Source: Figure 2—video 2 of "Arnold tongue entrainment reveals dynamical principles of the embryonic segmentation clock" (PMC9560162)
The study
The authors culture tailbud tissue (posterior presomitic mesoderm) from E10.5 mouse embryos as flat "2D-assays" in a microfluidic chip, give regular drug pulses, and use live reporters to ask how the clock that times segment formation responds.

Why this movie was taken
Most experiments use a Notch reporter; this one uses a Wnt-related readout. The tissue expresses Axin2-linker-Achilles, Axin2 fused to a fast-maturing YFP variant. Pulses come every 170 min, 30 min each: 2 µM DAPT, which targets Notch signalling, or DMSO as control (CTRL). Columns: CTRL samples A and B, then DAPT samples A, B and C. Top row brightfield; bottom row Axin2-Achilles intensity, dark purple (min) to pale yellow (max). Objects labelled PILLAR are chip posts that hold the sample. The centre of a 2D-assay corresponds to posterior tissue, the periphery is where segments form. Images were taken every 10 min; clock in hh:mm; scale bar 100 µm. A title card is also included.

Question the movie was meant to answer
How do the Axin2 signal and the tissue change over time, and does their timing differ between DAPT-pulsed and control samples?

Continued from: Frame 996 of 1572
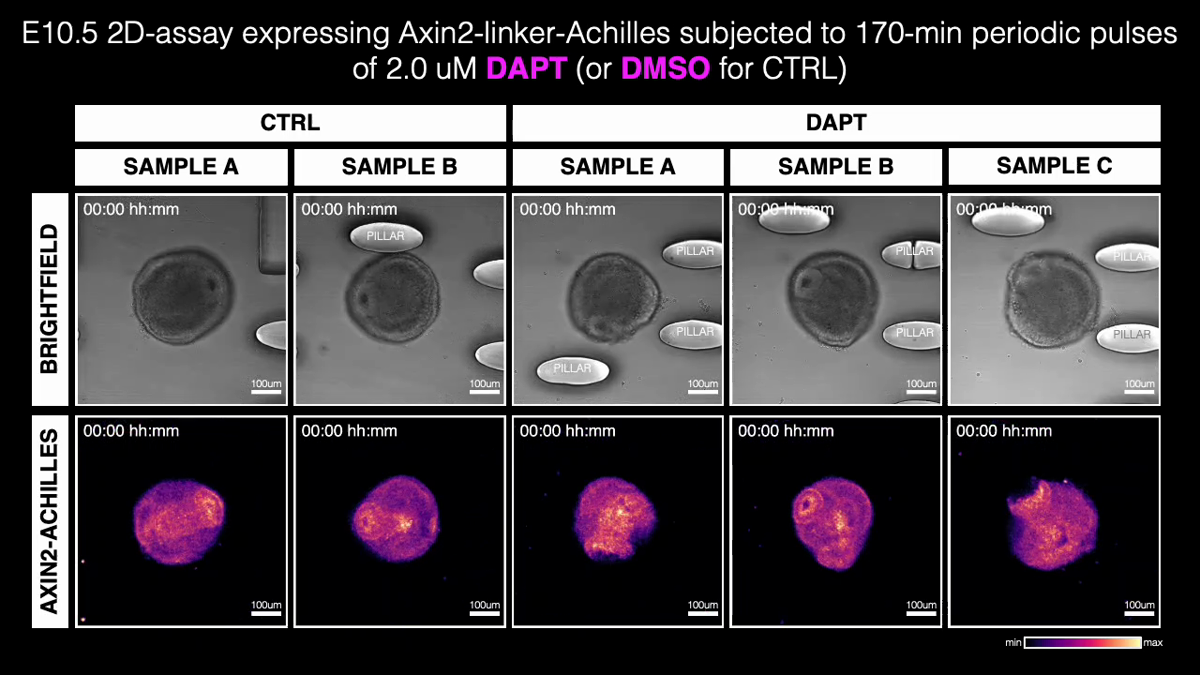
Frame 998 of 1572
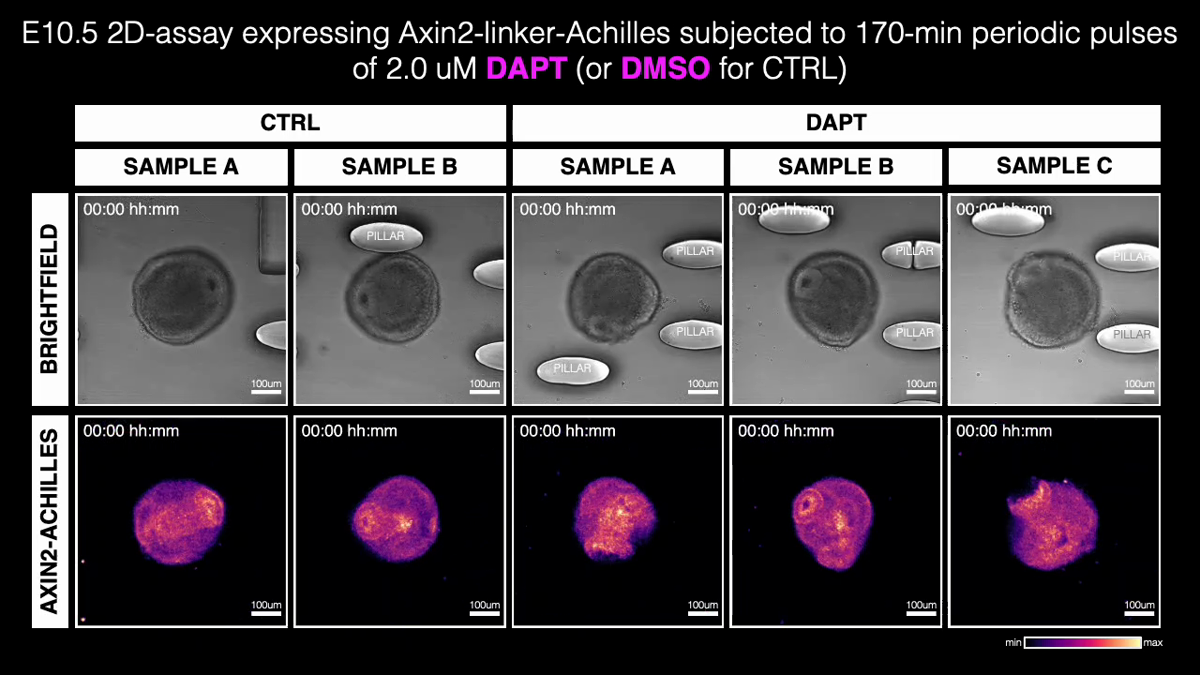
The tissue has not changed: the clock still reads 00:00, and all five explants are the same compact discs with the same patchy Axin2, so this replayed starting point adds no new cycle of the rhythm.

It does serve as a baseline for the later timing. Before any pulse, Axin2 is unevenly spread in every explant and none has the narrow peripheral bands that DAPT B and C later formed roughly every three hours. Those two also start with quite different patterns, a ringed pit in B and a notched, patchy disc in C, so their later near-synchrony is not simply a visible pattern carried over from dissection. They could still have begun at similar clock phases, because a single snapshot of Axin2 protein does not reveal phase.

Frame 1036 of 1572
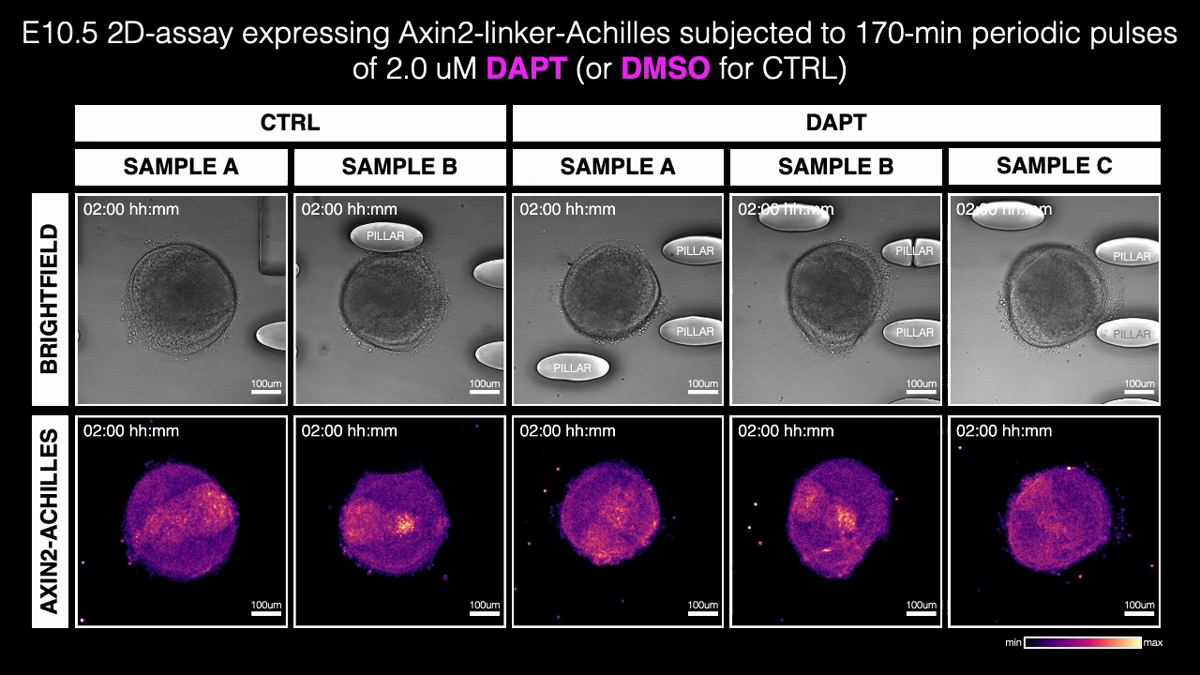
The replay returns the explants to their first two hours, when mesoderm cells attach and spread. The sequence is the same in every sample: Axin2 rises to a peak near 00:30, in both controls and all three DAPT explants, then declines by a quarter to over a third by 02:00. Because this precedes the first marked pulse at 02:20, it cannot be a response to that dose. A shared rise and fall could mean similar starting clock phases, a common reaction to dissection and mounting, or, for the fall, dilution by flattening, as each explant's area grows about one and a half times. If phases did start alike, the later difference between DAPT and controls would need to arise in culture.

Tissue closure and spreading overlap. DAPT C's notch fills mainly between 00:40 and 01:20, and its high-Axin2 lip becomes a patch within the disc. DAPT B's Axin2 ring fills in by 00:40, though its pit remains faintly visible in brightfield at 01:20. That fits gradual lumen collapse. Its central cluster stays high, so the decline is not uniform across tissues.

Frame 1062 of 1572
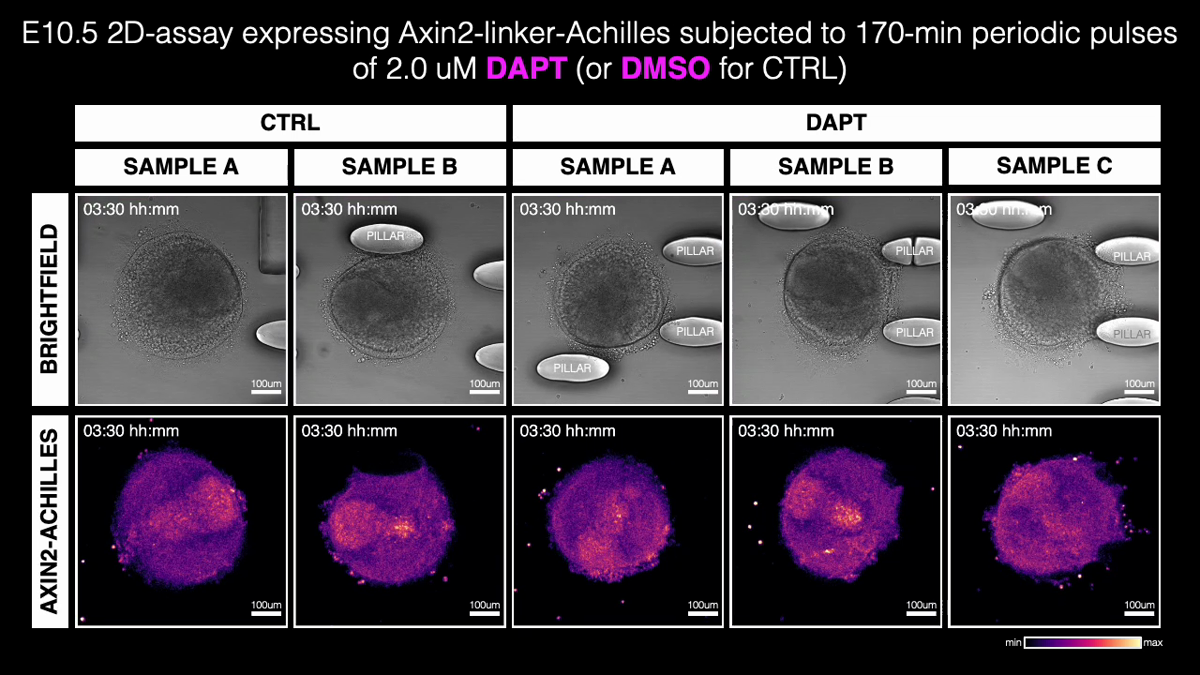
The mesoderm keeps advancing over the chip floor while its Axin2 stays nearly level. Control A and DAPT A grow in area by about a third and two-fifths, yet the signal in their mesoderm dims by only about a tenth. Dilution by flattening is therefore probably not the whole cause of the earlier fall in Axin2, though the optical sectioning is unknown and synthesis could be offsetting thinning. Small swells that crest near 02:40–02:50 in DAPT A and C and near 03:20 in control B suggest that synthesis does rise and fall during this stretch.

Control B's rounded high-Axin2 domain now matches a dark, bulging mass in brightfield, and control A's brightest area overlies its darkest core. Thicker or more closely packed cells could therefore raise the signal without stronger Wnt activity per cell. Control B's central speckled cluster remains separate, so density alone may not explain every bright domain.

The 02:20–02:50 pulse brings no visible divergence between DAPT and control. DAPT A's streak along one margin predates it and fades by 03:30, while DAPT C's edge becomes ragged toward the posts, probably through uneven cell outgrowth.

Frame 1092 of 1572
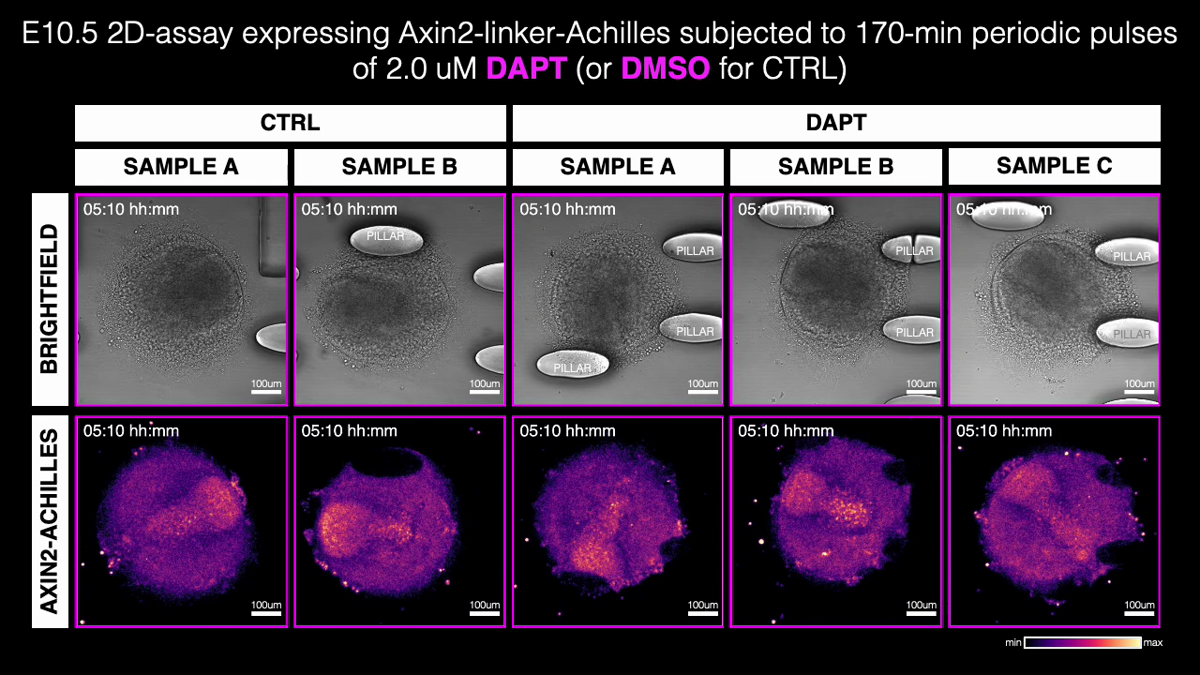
The flattening mesoderm passes through a full Axin2 swell in both groups before the 05:10 pulse: the crest comes near 04:00–04:50 in the DAPT samples, 04:30 in control A and 05:00 in control B. It is shallow, a few per cent of the level, but it rises and then falls while spreading continues in one direction, so it is probably a clock cycle rather than thinning. The DAPT samples and control A sit at similar phases, which means that agreement among the DAPT explants at this stage is not evidence of a drug effect.

The tissues also resolve into different Axin2 levels. In control B the rounded domain gains Axin2 by about a fifth while its bulging brightfield outline softens. If that softening means flattening, thickness alone cannot explain the gain, so stronger Wnt activity per cell, or slower Axin2 loss, becomes more likely, though the domain could also be sinking into focus. Its inner speckled cluster instead loosens, probably as cells spread apart. DAPT A's central streak joins its lower patch by about 04:20, and lower-Axin2 lanes sharpen beside the domains in DAPT A, DAPT C and control A. This regional sorting occurs in both groups, so it is no sign of Notch inhibition.

Control B's sheet extends arms around its post, and DAPT A's margin reaches its lower post, consistent with cohesive crawling.

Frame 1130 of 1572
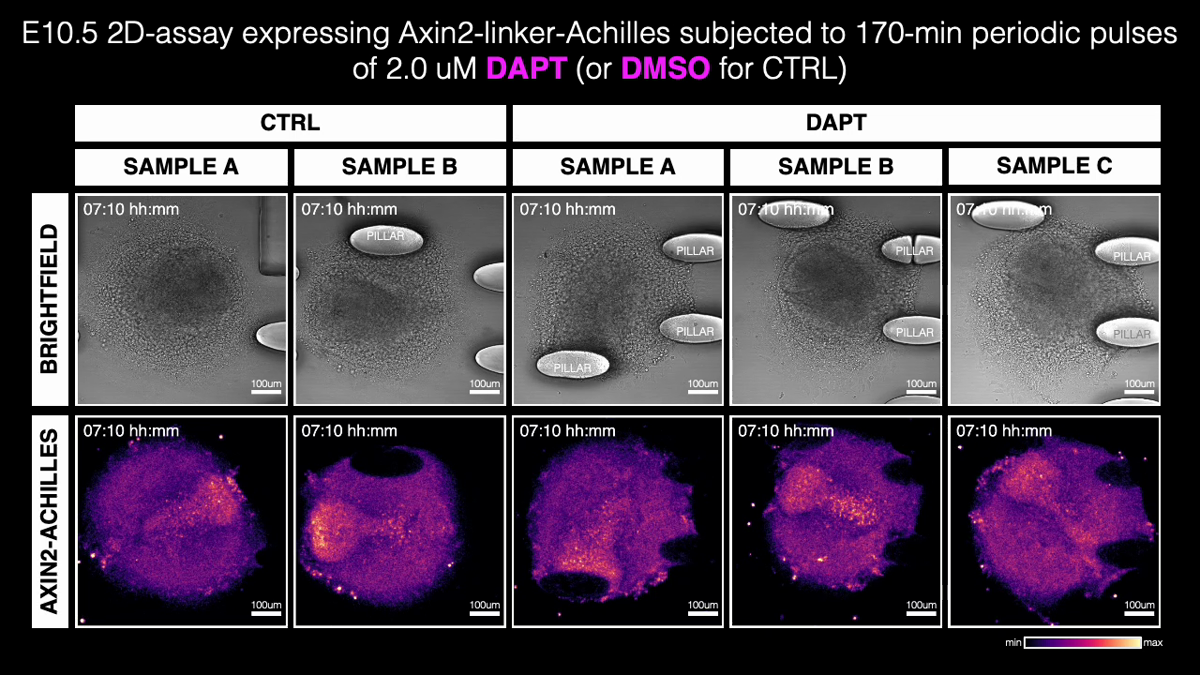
The DAPT A tissue is being reshaped by adhesion and crawling, and its Axin2 pattern moves with it. The sheet sends arms around its lower post from about 05:50 and nearly encloses it by 07:10. Over the same period its high-Axin2 patch flattens into a broad arc along the post and the inward streak fades. This gradual change is more consistent with cells being displaced and spread, or packed against the post, than with a travelling clock wave, although lower Axin2 per cell in the streak is also possible. Control B's rounded domain behaves differently: it keeps its shape and stays high without a steady gain, while its inner cluster keeps loosening.

The surrounding mesoderm does cycle, beneath these larger patterns. After a low near 05:20–05:30, Axin2 in DAPT A, DAPT C and control A crests at about 06:20–06:30 and is falling by 07:10. Control B is out of step, lowest at 06:30. The pulse ends by 05:50 and the rise follows it in the DAPT samples, but control A rises at the same time, so the dose cannot be credited with it. Any drug effect on the rhythm has not yet built up.

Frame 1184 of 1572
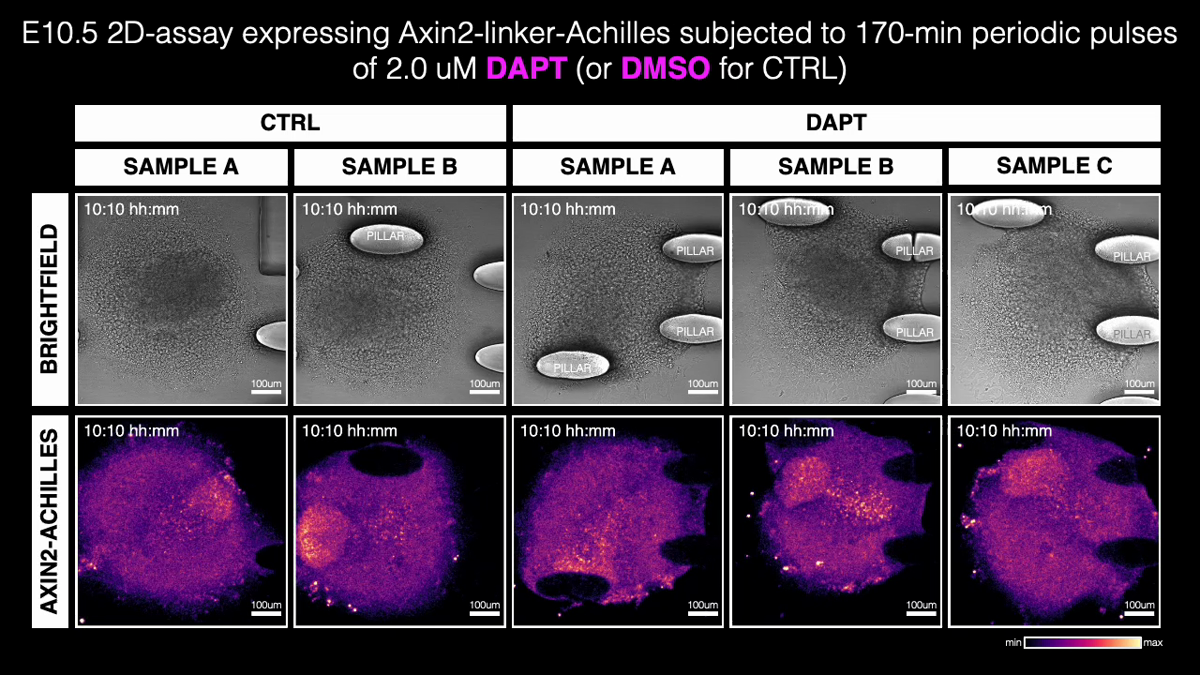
The high-Axin2 tissue is separating into a compact marginal domain and scattered inner cells. In control A the bridge between them weakens from about 07:40 and is mostly specks by 09:10; control B's neck thins over the same period, as does DAPT C's inward arm. The rounded domains do not enlarge as the bridges fade, so bridge cells probably disperse into the surrounding tissue or lose Axin2, rather than being pulled back into the domain. DAPT B's dense central cluster persists.

The lower-Axin2 lanes beside these structures also fill in, leaving the mesoderm more uniform, probably as cells mix. The slight strength of control A and DAPT A at 10:10 has another cause: it is the crest of a two-hour Axin2 cycle, whose previous crest came near 08:20 and whose low lay near 09:10. DAPT B follows closely, at 08:00 and 09:50, and DAPT C a little later, while control B crests between them at 09:30. Most of the mesoderm rises and falls nearly together, with the rim lagging in DAPT A, so no narrow front crosses the tissue. With both groups still near two hours and control A in step with DAPT A and B, the 08:00 pulse has not yet altered the rhythm.

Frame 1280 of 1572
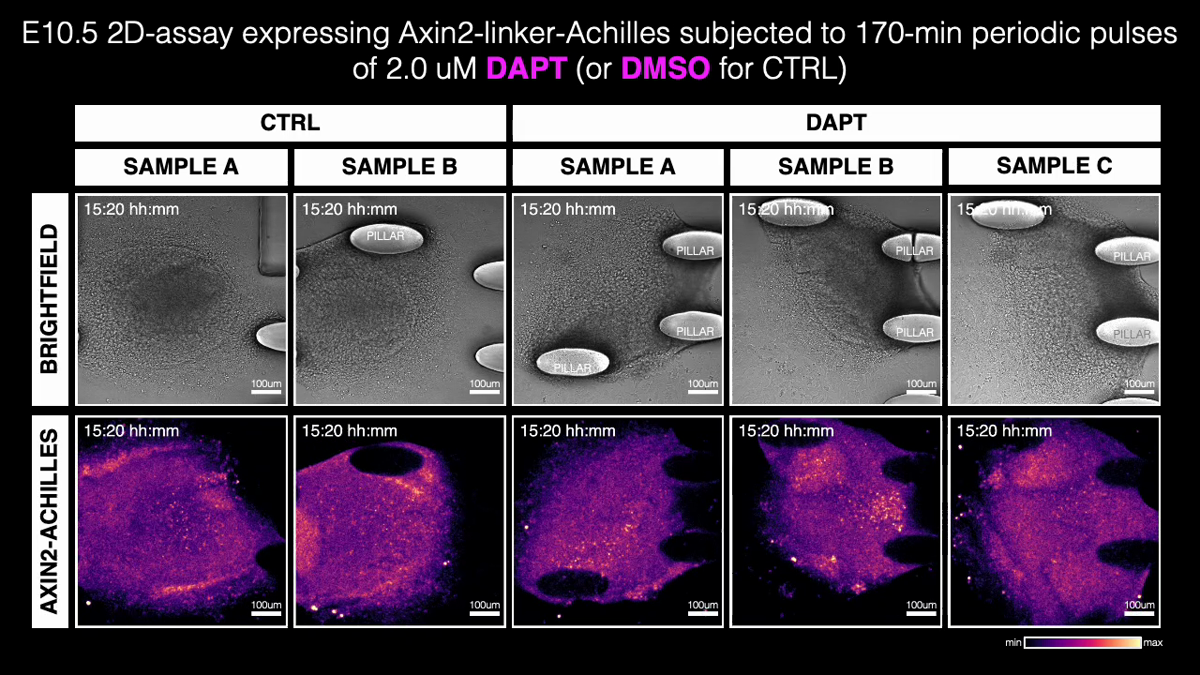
Mesoderm cells at the periphery now turn the shallow tissue-wide rhythm into sharp Axin2 bands. In DAPT C the signal first lifts across a broad area at 12:40–13:00, then narrows into a rim band that is strong at 13:40–14:00, thinner at 14:40 and almost gone at 15:20. Interior first, then a narrowing band at the rim, is what a wave slowing where segments form would produce. DAPT B follows similarly. Control A has a faint rim stripe at 12:20–13:20 and a much stronger one, farther in, from 14:20; control B's arc gathers by 15:20. The controls are therefore not simply later.

Their cycle also stays shorter. Control A crests at 12:00 and 14:00 and control B at 11:00, 13:00 and 15:10, whereas DAPT C's interval stretches to about two and a half hours and DAPT B shows no clear crest between 09:50 and 13:50.

Losing the band in about 80 minutes means Axin2-Achilles can be removed quickly there. The 10:50 pulse brings no such band within the next hour, so a dose alone is not sufficient; cells probably must first mature toward segment formation. DAPT B's furrow sharpens by 13:40, so morphological boundaries probably begin despite Notch pulses.

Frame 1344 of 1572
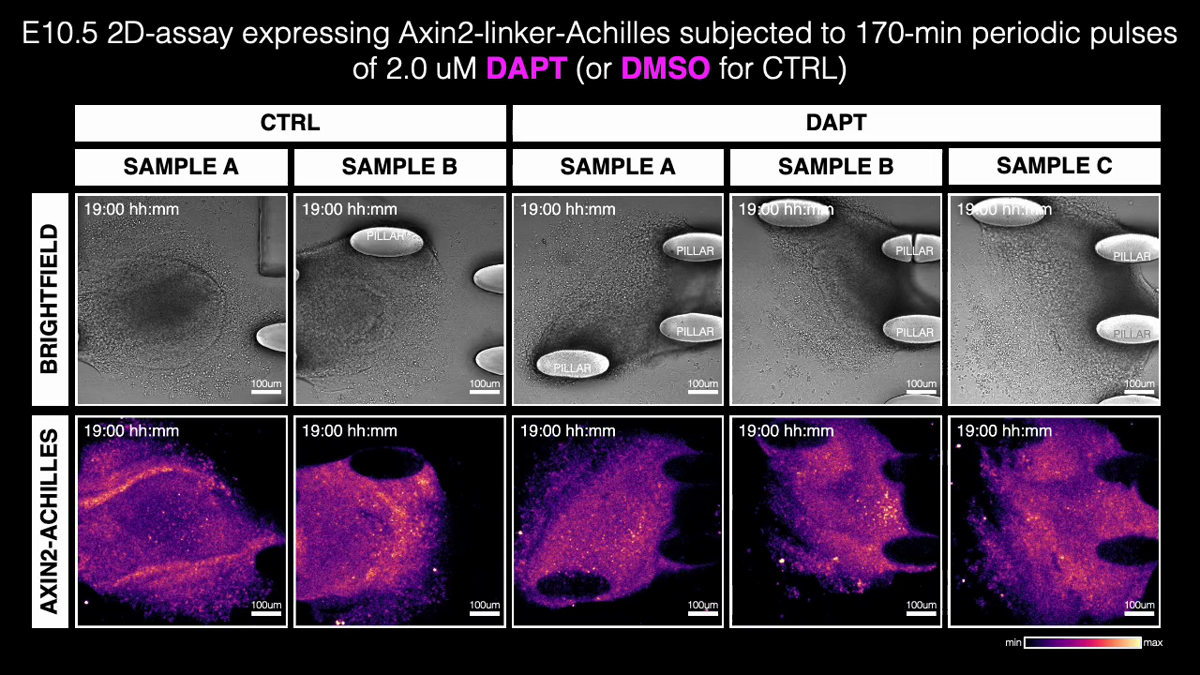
Axin2 in the mesoderm of all three DAPT explants crests within about 20 minutes, at 16:20–16:40, and their peripheral bands follow. DAPT C's band builds from 15:40, is strong at 16:20–17:20 and has mostly faded by 18:20. DAPT B peaks at 16:40–17:20, and DAPT A shows a thin streak along its outer margin at 17:00–17:40 that is gone by 18:40.

The controls cycle faster. Control A crests at 15:50 and 17:50 and control B at about 17:10. Control A's arcs of 14:20–16:15 give way to new ones about 40 µm farther in, and these to others after 18:00. Control B's outer arc peaks at 16:00–16:30 and dims by 17:10, then a broader arc gathers farther inward and stays strong at 19:00. Successive waves probably stop nearer the centre as segment formation consumes unsegmented mesoderm, which fits the furrows around both control cores. In DAPT B and C the new band sits about 85–90 µm inward of the previous one, roughly twice control A's step, as expected if each slower cycle marks off more tissue.

DAPT therefore seems to slow and align Axin2 pulses rather than create them. DAPT C's band begins before the 16:30 dose, favouring entrainment by earlier pulses.

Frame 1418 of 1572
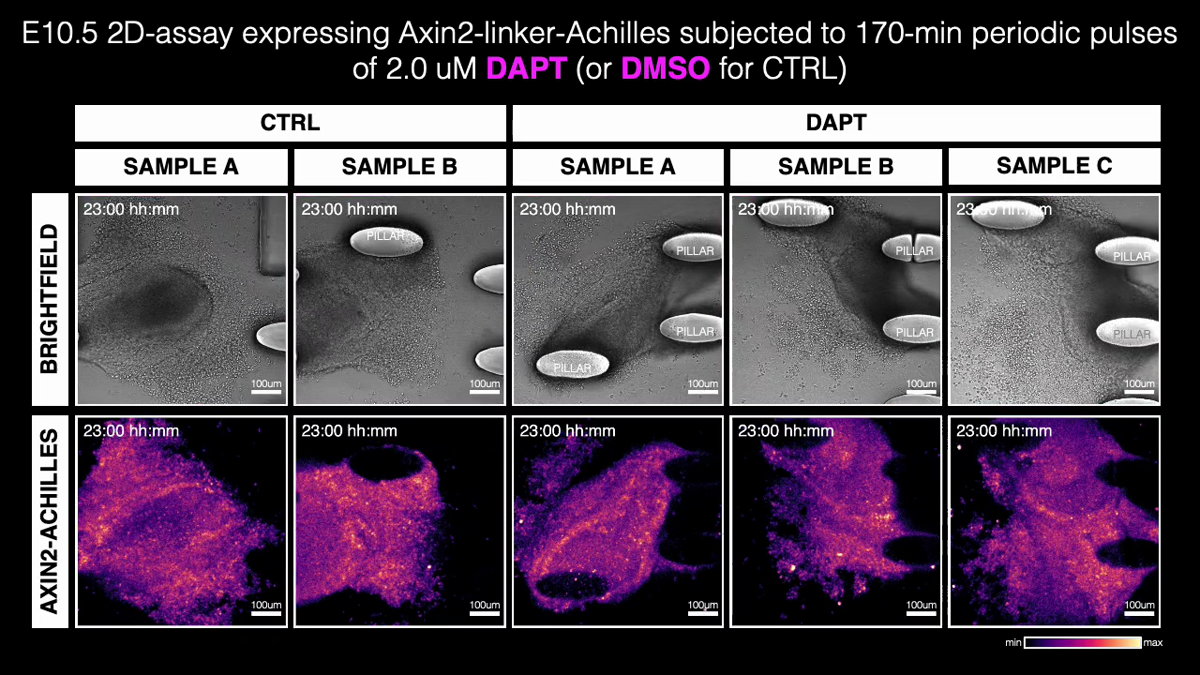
The presomitic mesoderm in the DAPT explants completes another slow Axin2 cycle and begins the next. DAPT C's band builds from 19:00, is sharp at 19:40–20:20 and is largely gone by 21:40. DAPT A's margin carries a clear streak at 19:40–20:40 and another from 22:20, about 170 minutes apart. By 23:00 narrow bands mark all three explants. These last bands sharpen just after the 22:10 pulse begins, so timing alone cannot exclude some contribution from that dose, but the repeated spacing still favours entrainment.

The controls stay out of step with this pattern and with each other. Control A's lower arc of 18:20–20:30 fades, while its upper arc is replaced by one nearer the core at 20:30–22:00 that is still visible at 23:00. Control B's outer arc disperses as Axin2 strengthens nearer its core. Both controls' cores and their bounding furrows contract inward, consistent with segment formation consuming the remaining unsegmented mesoderm. DAPT A instead draws into a compact sheet between its posts, leaving a sparse fringe of cells behind.

